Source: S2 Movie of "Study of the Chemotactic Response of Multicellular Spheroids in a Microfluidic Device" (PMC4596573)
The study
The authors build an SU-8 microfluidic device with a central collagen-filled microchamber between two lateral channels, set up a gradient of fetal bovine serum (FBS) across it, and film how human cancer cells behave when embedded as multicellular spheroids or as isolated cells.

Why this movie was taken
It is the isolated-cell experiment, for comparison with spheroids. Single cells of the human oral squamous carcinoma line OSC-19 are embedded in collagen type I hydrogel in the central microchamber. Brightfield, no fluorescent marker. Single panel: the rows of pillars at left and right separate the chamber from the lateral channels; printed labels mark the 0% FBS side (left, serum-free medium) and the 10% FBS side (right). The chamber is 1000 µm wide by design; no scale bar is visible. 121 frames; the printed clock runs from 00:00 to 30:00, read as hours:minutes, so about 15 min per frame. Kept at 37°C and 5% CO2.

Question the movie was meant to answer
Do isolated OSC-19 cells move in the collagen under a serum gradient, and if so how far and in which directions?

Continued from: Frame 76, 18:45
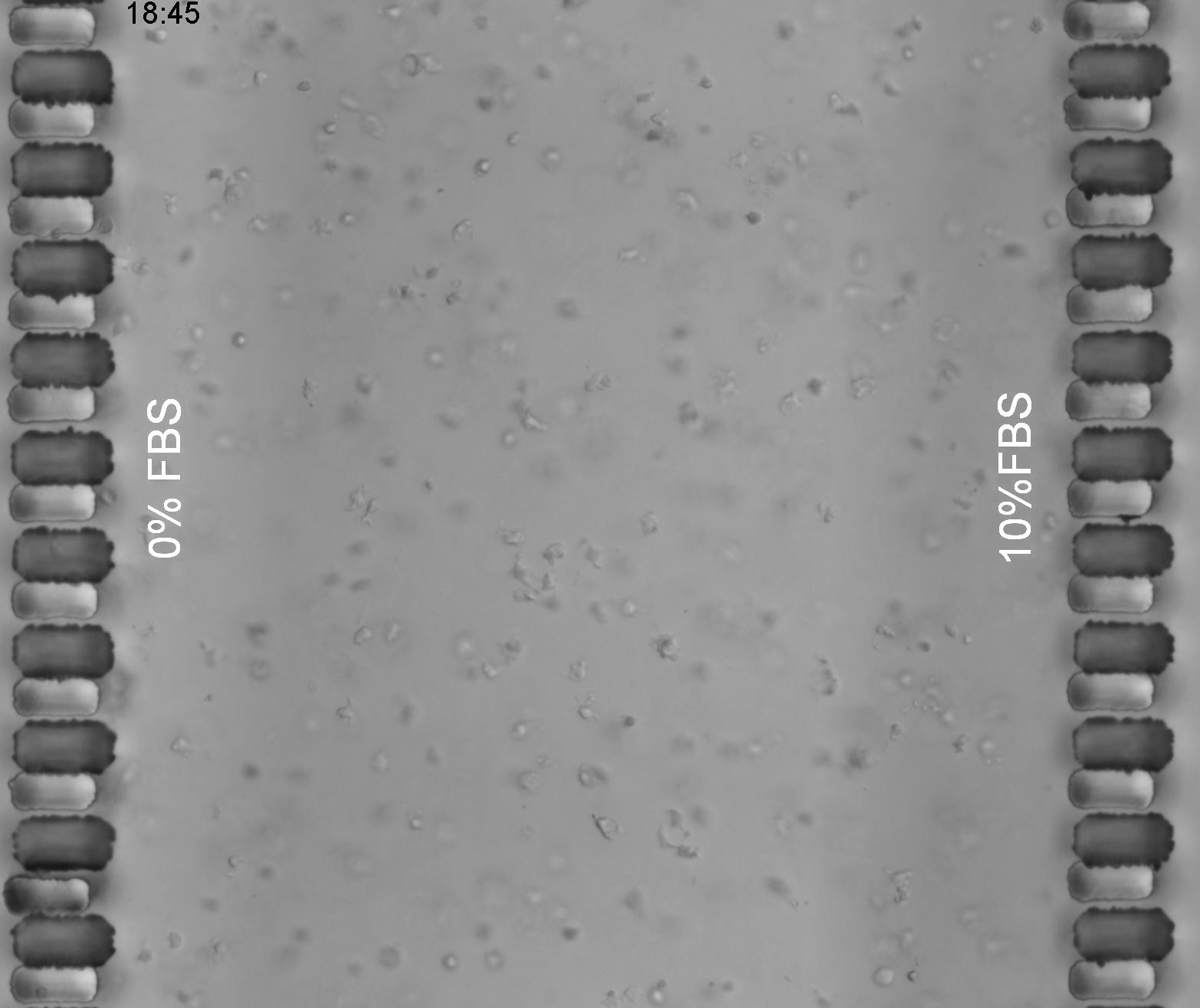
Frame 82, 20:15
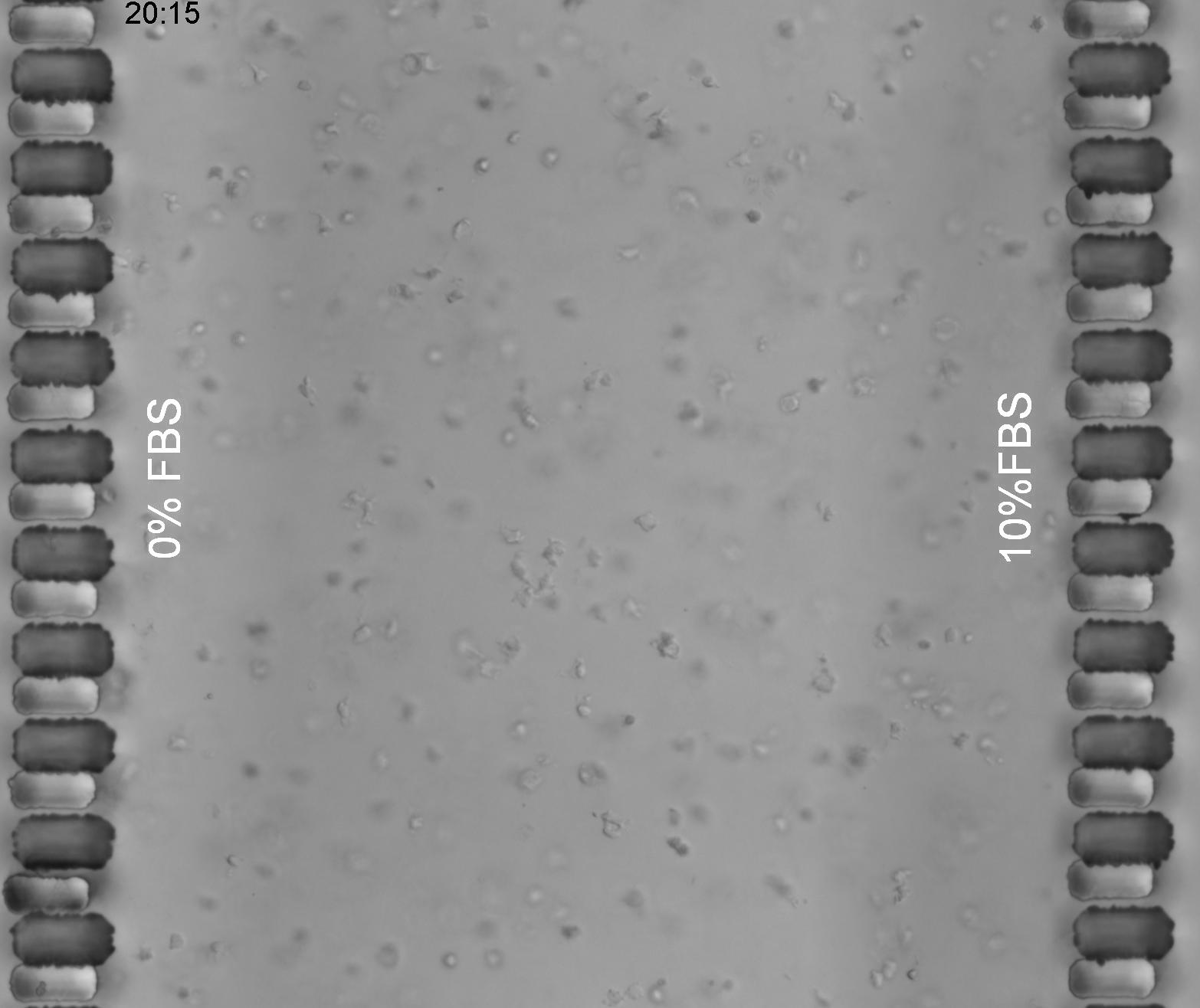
An OSC-19 cell divides within the collagen: the large, smooth sphere low in the serum-side half is still one body at 19:30, then by 19:45 is two, and by 20:15 the daughters are longer and separate. It was round for about two and a half hours before splitting. Growth is therefore going on in the gel even though travel is not. Other cancer cells dividing in collagen push fibrils aside to make this room (PMC7887597), though fibrils are not visible here.

Elsewhere contraction is fast. In the lower middle, the large cluster keeps its loose curve until 19:15, but from 19:30 draws into small, dense bodies and stays that way. Adhesions probably let go while actomyosin tension pulled the cells inward, although early death could also shrink them. The oval body beside it instead becomes irregular and sends out short points.

The serum-side cell that collapsed by 18:30 remains small and dense with no daughters, quite unlike the dividing cell, so sustained contraction or early death is more likely. Its neighbour toward the chamber centre has rounded too. Near the serum-free side, a lumpy cell becomes angular by about 19:30 and holds that shape, probably gripping fibrils. Neighbours keep their spacing, without visible chemotaxis.

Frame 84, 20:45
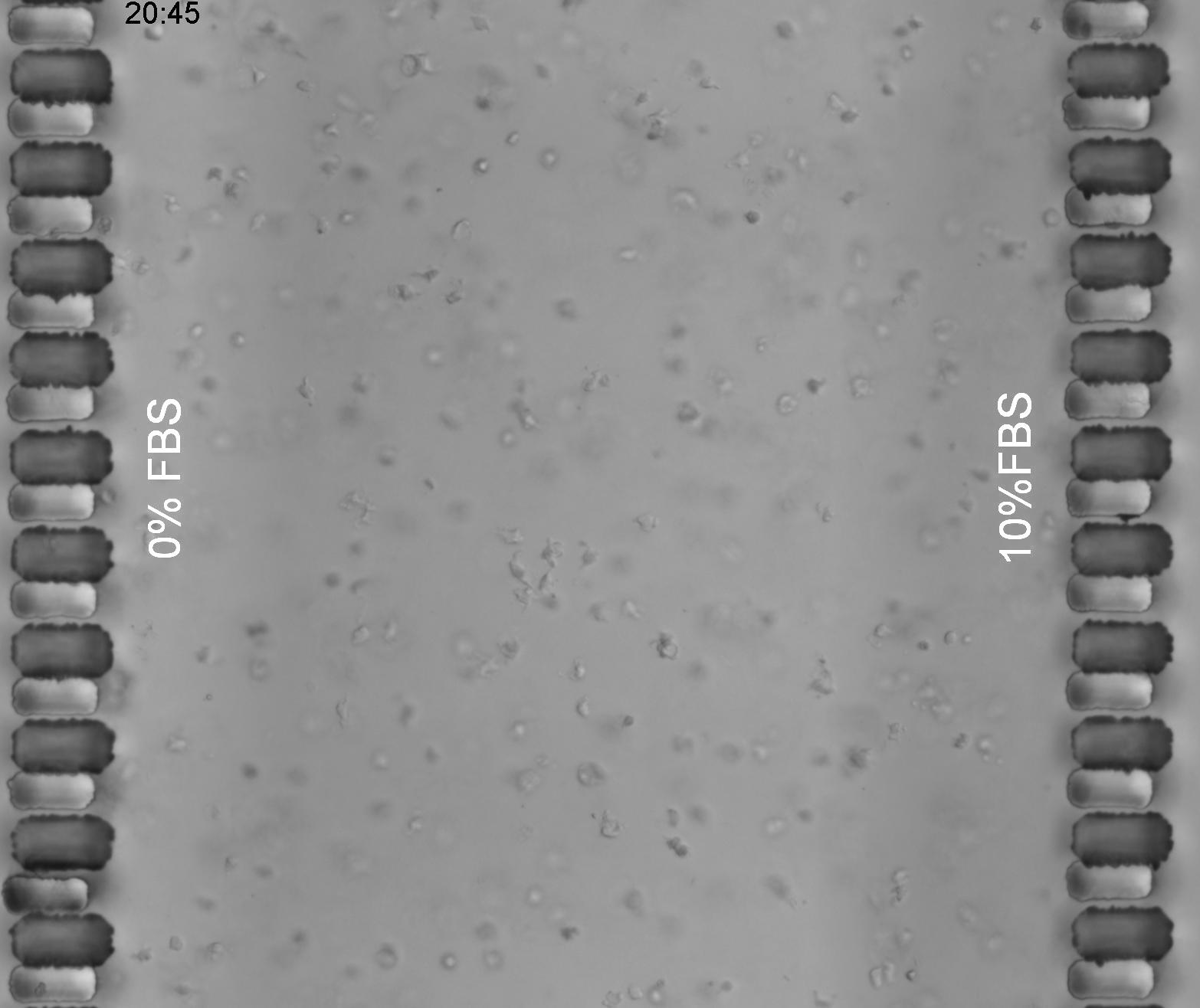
The OSC-19 cells mostly hold their positions and grip on the collagen over this half hour, with small local retractions rather than a new phase of migration. In the upper serum-free half, a tapered cell keeps its shape until 20:30, then is smaller and more compact by 20:45. Its adhesions probably let go as cortical tension pulled the body in, although a slight focus change could exaggerate this. Lower in that half, a branched cell or clump keeps its arms, so contraction is not synchronised and some contacts probably still bear load.

The serum-side cell that collapsed by 18:45 is still dense and undivided after two hours, making ordinary mitotic rounding less likely still; sustained contraction or early death remain possible. In mid-chamber, one small cell may have shifted a few micrometres toward the serum-free side, but a change in outline could explain it. Other neighbours keep their spacing, so there is still no visible chemotaxis.

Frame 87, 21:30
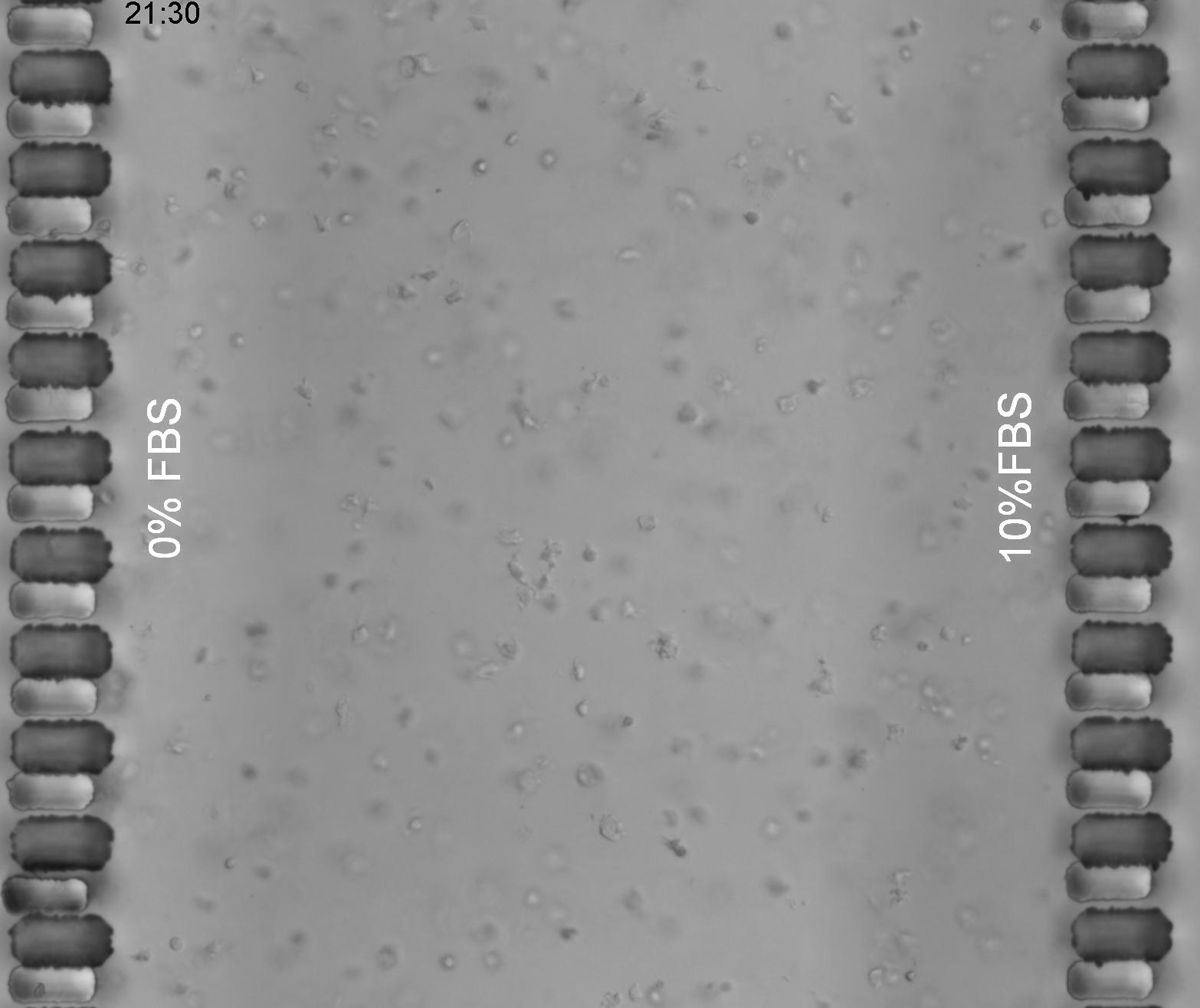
The OSC-19 cells keep alternating between contraction and renewed spreading, and some that had pulled in are extending again. On the serum side, the cell that had rounded beside the collapsed one stays round until 21:00, then is angular by 21:15 and remains so, probably because new protrusions have gripped collagen. Its collapsed neighbour is still dense and undivided after nearly three hours, so sustained contraction or early death remains open for that cell.

In the lower middle, the small dense bodies left by the contracted cluster form a more tapered outline by 21:15. If this is active protrusion, it argues against death there, though overlap or focus could contribute. The formerly oval body beside them loses its points and rounds up again, as does an angular cell in mid-chamber. Near the serum-side pillars, a small round cell becomes curved. Centres hardly move relative to neighbours, so traction is still local and reversible, without visible chemotaxis.

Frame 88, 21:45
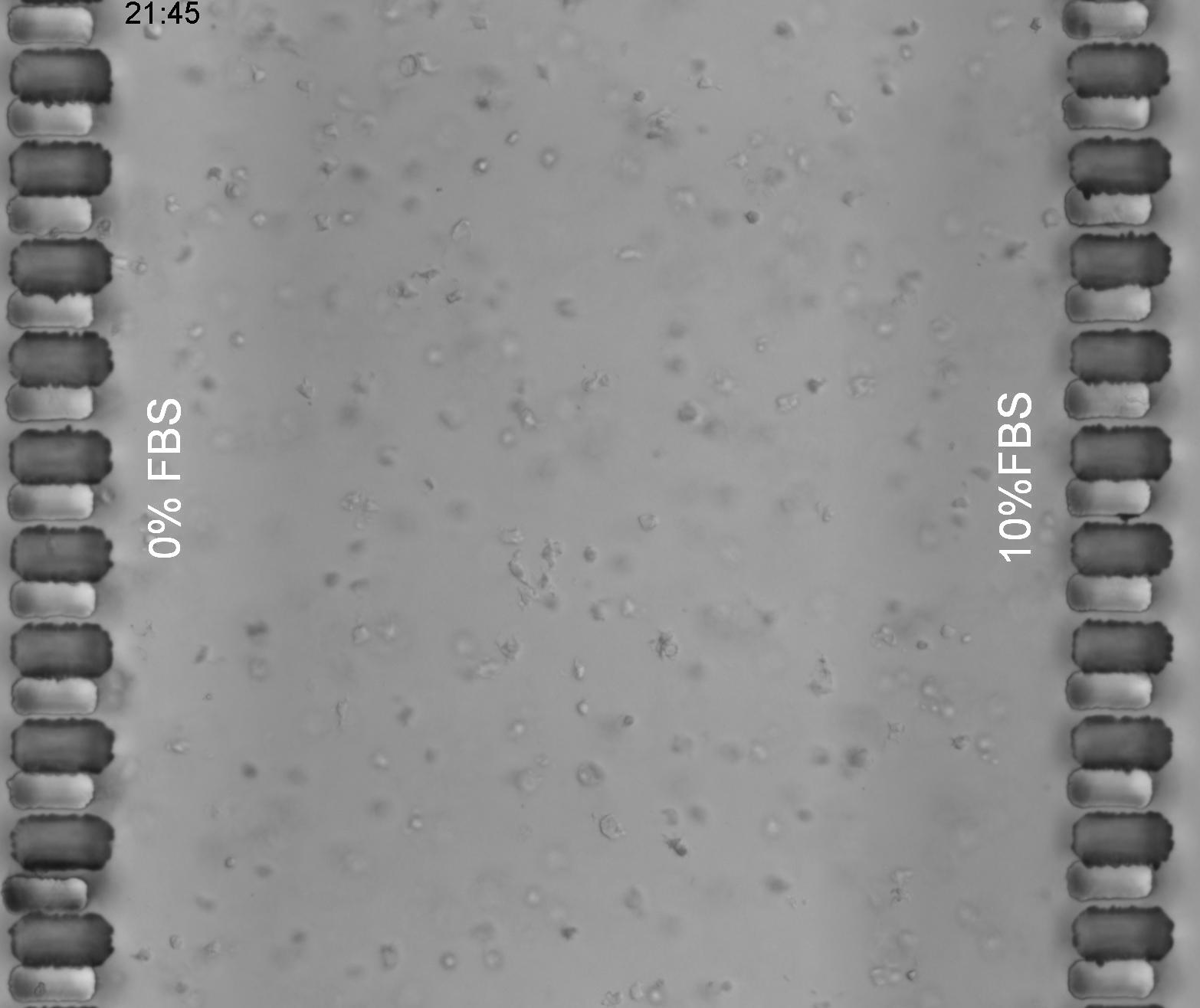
Small groups of OSC-19 cells keep testing the collagen over these 15 minutes, without a coordinated advance. In the lower serum-side half, a compact, lumpy cell or clump broadens a few micrometres toward the serum channel. Its nearest neighbours hold their spacing, so this is local spreading rather than drift, probably a protrusion or bleb pushing into the gel. Its trailing side has hardly moved, so the body has not been pulled along, and one such extension cannot show chemotaxis.

In the lower serum-free half, a rounded, loop-like cell becomes narrower and more tapered, so shape change still does not depend on being near serum, although slight refocusing could exaggerate it. The serum-side cell that collapsed by 18:45 stays dense and undivided after three hours, making early death or sustained contraction more likely than mitosis. The contracted bodies in the lower middle and the rounded cell beside them barely change.

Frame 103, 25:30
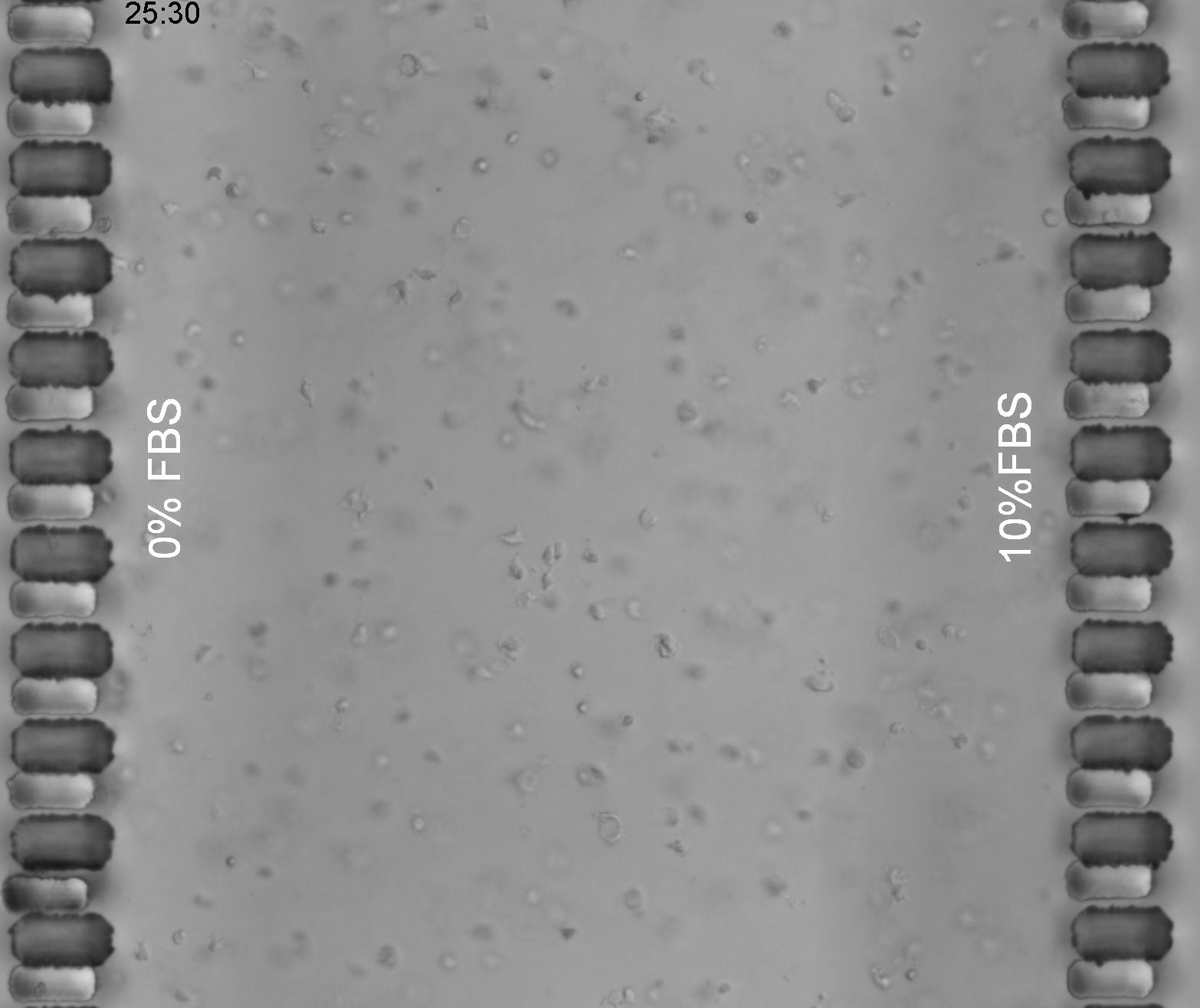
Some of the collapsed OSC-19 bodies are now probably dead cells breaking down. The dense bodies in the lower middle, unchanged for over four hours, lose most of their contrast between 24:00 and 24:15 and are left as a thin remnant. A dense ball lower in the serum-free half fades just as abruptly at about 24:00. Neighbours stay sharp, so focus is not the cause. A condensed cell that suddenly loses its contents in this way fits membrane rupture after apoptosis, seen elsewhere as a steep loss of cell mass (PMC6994697). The serum-side cell that collapsed by 18:30 is still dense after seven hours, with no daughters.

In the lower serum-free half, a thin, tapered cell compacts at its upper end by about 24:00 and leaves a beaded trail below, by retraction or fragmentation; its centre shifts without any crawling.

Other cells spread. A mid-chamber cell lengthens into a curved body, a lumpy serum-side cluster opens into a crescent without gaining ground toward serum, and the two daughter cells become ragged and elongated before 25:30. In the mid-chamber cluster one body separates while others stay joined by thin strands, so some contacts hold. Neighbours keep their spacing, without visible chemotaxis.

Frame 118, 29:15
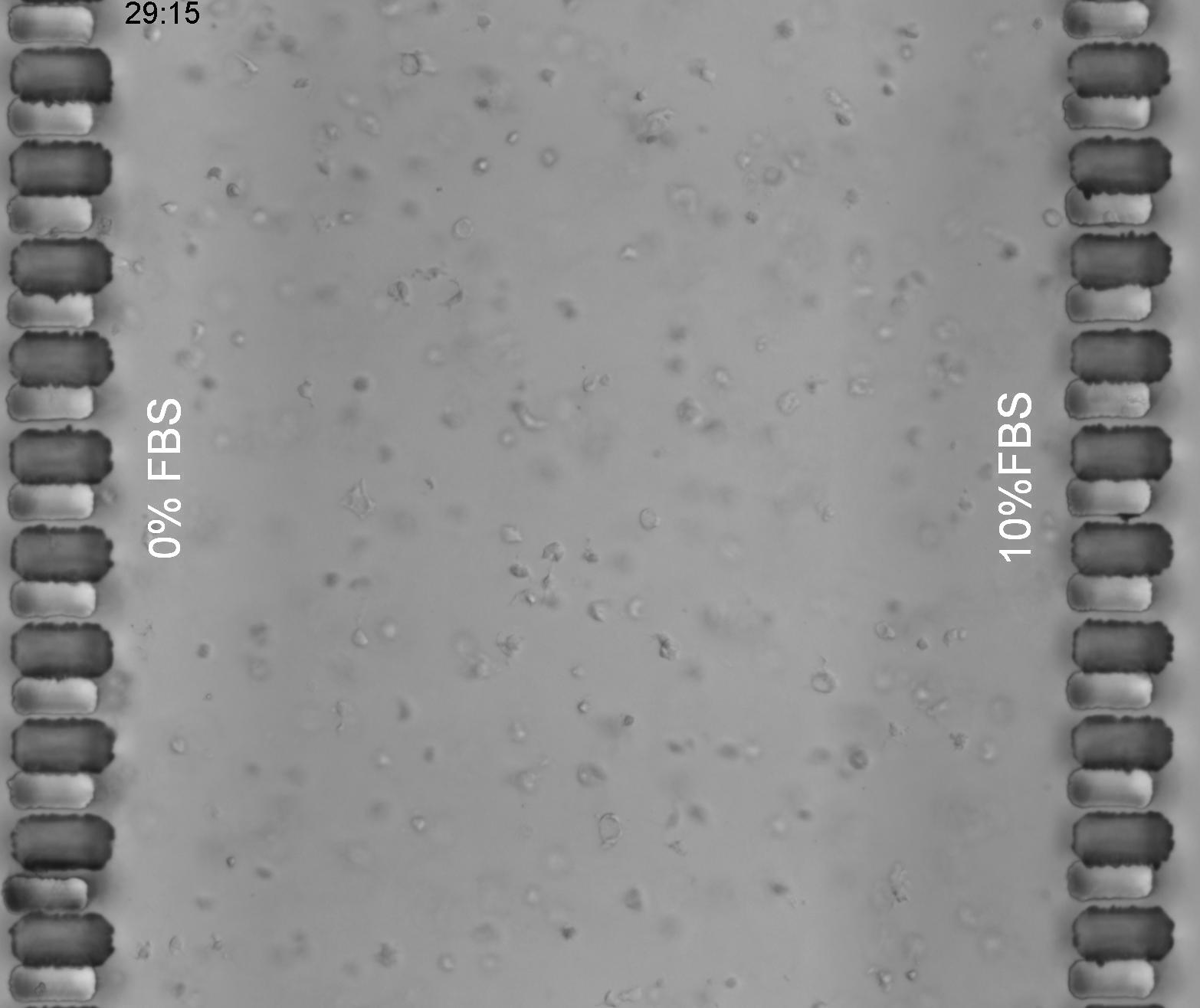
More of the collapsed OSC-19 cells break down, while their living neighbours keep gripping and releasing collagen in place. The serum-side cell that collapsed by 18:30 stays dense until 25:45, then between 26:00 and 26:15 shrinks to a small, pale, pointed remnant that no longer changes. A dense ball in the lower mid-chamber vanishes to a faint spot between 27:30 and 27:45. Condensation for hours followed by abrupt loss of contrast probably means death with membrane rupture, not prolonged contraction or mitosis, although no viability marker confirms it.

In the lower serum-side half, the crescent-shaped cell stays curved or tapered until 28:00, then closes into a ring-like oval and is round by 29:00 at almost the same spot. Its adhesions probably let go faster than they formed, letting cortical tension round it without net displacement; mitotic rounding is possible, and daughters would reveal it.

Near the middle of the chamber, a small tapered cell instead opens into a broad arch, and in the serum-free half a lumpy cell or clump becomes star-shaped, so spreading still does not need proximity to serum. An angular mid-chamber cell rounds up after 28:30. Cells keep their neighbours, without visible chemotaxis.

